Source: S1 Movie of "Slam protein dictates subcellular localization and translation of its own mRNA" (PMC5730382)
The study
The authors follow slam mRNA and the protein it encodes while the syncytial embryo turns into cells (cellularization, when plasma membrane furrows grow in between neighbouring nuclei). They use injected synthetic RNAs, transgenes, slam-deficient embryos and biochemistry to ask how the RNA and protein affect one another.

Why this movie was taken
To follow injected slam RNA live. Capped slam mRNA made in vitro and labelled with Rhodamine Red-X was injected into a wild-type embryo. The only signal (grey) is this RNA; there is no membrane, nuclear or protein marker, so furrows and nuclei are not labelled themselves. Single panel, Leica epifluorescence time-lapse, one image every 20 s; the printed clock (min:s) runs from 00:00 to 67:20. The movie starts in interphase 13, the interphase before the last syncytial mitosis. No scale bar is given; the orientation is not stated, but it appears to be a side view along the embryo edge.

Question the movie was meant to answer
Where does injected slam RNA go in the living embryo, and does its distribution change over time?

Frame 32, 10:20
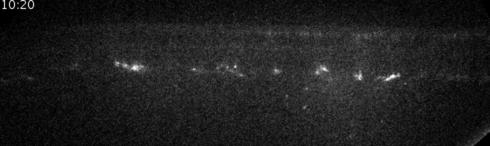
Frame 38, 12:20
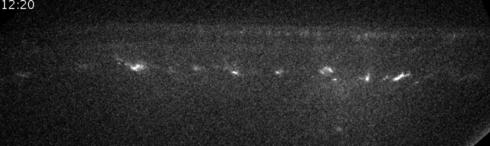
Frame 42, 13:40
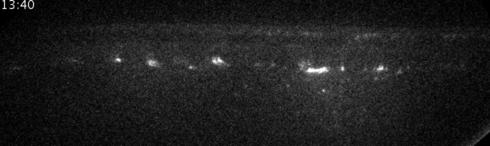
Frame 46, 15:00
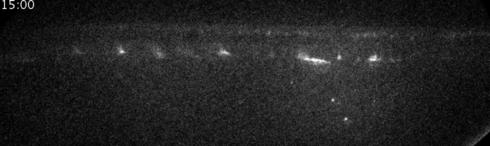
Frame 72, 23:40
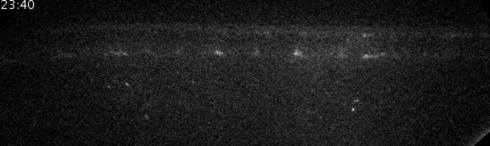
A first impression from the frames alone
The RNA pattern seems to be remembered through the last syncytial mitosis: clusters keep their order and roughly their spacing. Most deep clusters seen at the deepest point (about 10:20-12:20) can be matched in order to clusters after the layer has risen and slid (19:00-23:40). The intervals between them change only modestly, although the layer reverses both depth and direction in between. Nuclei should roughly double in this mitosis, and about half of the later furrows should be new. A pattern that neither doubles nor resets suggests that RNA stays on old sites (cycle 13 furrow remnants or another persistent scaffold) and that new furrows start with little or none. The wide early gaps would then be gaps between inherited sites rather than between neighbouring cells. The notes report persistent clusters but not this old-versus-new reading. The identification with old furrows is inference, because nothing marks nuclei or membrane.

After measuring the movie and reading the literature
RNA clumps keep their places through mitosis
In one fly embryo, six of eight bright clumps of injected slam RNA kept their order and rough spacing through the last division before cells form, as the paper's own drawing of RNA kept on old furrows predicts, but the movie cannot show that new furrows start out empty.

What this movie cannot do comes first. Nothing marks membrane or nuclei, there is one embryo, and no second movie exists. Old and new furrows therefore cannot be told apart, and no mechanism is tested.

Before cells form, a fly embryo divides its surface nuclei one last time. Furrows deepen between the spindles, partly retract, then become the walls of the new cells, joined by new furrows between sister nuclei. The first reader suggested that injected slam RNA stays on the old furrows through this step.

The core observation holds for most clusters. The RNA row deepens, returns and never disappears. Of 8 bright clusters before the return, 6 link both forward and backward to clusters at frame 62, five of them firmly; at frame 72 it is 5 of 8. Shifted starting positions give at most 1. Intervals change by about 4-5 px on average, and whole-row profiles match better than shuffled rows.

Several measurements go against a fully remembered pattern. Two of the 8 are not retained. The match is weak at the turning point (r 0.48, p 0.04), and one of the six fades to near background there. As retraction begins, a cluster appears about midway between two old ones and persists, and others brighten briefly. One-way tracking proved uninformative, so tracks to frame 98 carry less weight. The gains and losses coincide with a fast slide of the row, so movement through a single focal plane is their likeliest cause; an early new furrow is not excluded.

The expectation of doubling needs correcting. A line across a simulated sheet gains about 1.5-fold in crossings, a quarter of them new. The five tracked intervals predict about two insertions, against one or two candidates seen. Whether new furrows start poor in RNA is therefore open.

The source paper already contains the idea. Fig 1A draws slam RNA and protein kept on the retracting tips after mitosis 13, then a new furrow that soon becomes indistinguishable; the caption states that the furrow extends and retracts. Elsewhere, myosin and Dunk are first seen at old furrows, and anillin mRNA lies at furrow fronts throughout the cycle. The tracking adds a count, not a new conclusion.

I judge retention on old furrow tips about 75% likely. Deciding whether old and new furrows start unequal needs labelled slam RNA with membrane and histone markers, viewed from the surface.

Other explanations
1. The midway cluster is a new furrow that received RNA at once (about 25% for that cluster). For: timing, midway position, persistence. Against: it rises in the frames of fastest sliding, with an oblique streak at frame 40, and the other brightenings of those frames also lie on the deeper edge of the row.
2. Movement of the sheet through one wide-field plane causes the gains and losses (about 65% for those). For: groups of dots lost at the same moment. Against it as the account of persistence: 6 of 8 clusters survive the slide. Not directly testable without a z-stack.
3. RNA lumps on a non-furrow cortical scaffold, or dye aggregates (about 15%). For: uneven brightness already in interphase 13, no marker. Against: the row follows extension, retraction and cellularization; in the paper injected RNA does not localize without Slam protein.
4. Chance alignment: rejected for the set (shifted seeds at most 1 v 6; shuffled rows), though not for the weakest single cluster (x 279).

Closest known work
Nearest: PMC5730382 (source, opened) draws slam RNA retained on old furrow tips, then new furrows. What is left as new is only a site-by-site live count in one embryo.
Nearest outside it: PMC4958320 (opened): myosin first appears at the base of retracting metaphase furrows ('old furrows') at telophase 13, and old and new furrows become nearly indistinguishable at 4-5 min; Dunk is likewise first on old furrows. Protein, with geometry resolved; no RNA.
PMC6110771 (opened): anillin mRNA partly colocalizes with the front edge of pseudo-cleavage furrows throughout the cell cycle; fixed, not followed site by site.
PMC5786337 (opened): next-cycle ingression starts before syncytial furrows have fully retracted; no RNA.
PMC4011086 (opened): Slam and Patj focus at furrow canals in early cycle 14; no inheritance of RNA.
Acharya et al. 2014 did not come up in searches and was not read.

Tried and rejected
A free path tracker jumped to the brightest cluster; its tracks were discarded and replaced by linking after removal of the common shift, then checked by two-way linking with shifted seeds. One-way linking was found uninformative (6.8 of 8 shifted seeds also captured). Peak counts (9.9 before, 6.5-7.8 after) do not test doubling because the signal dims. A rise from 11 to 17 faint late peaks hints at filling-in but used unequal averaging and a low threshold, so it is not evidence. Without the widest gap the interval correlation rests on four values (r 0.61-0.81). The profile match falls late: 72 v 190 r=0.38, p=0.07, so no claim is made to the end of the movie. No scale bar, so gaps cannot be compared with nuclear spacing.

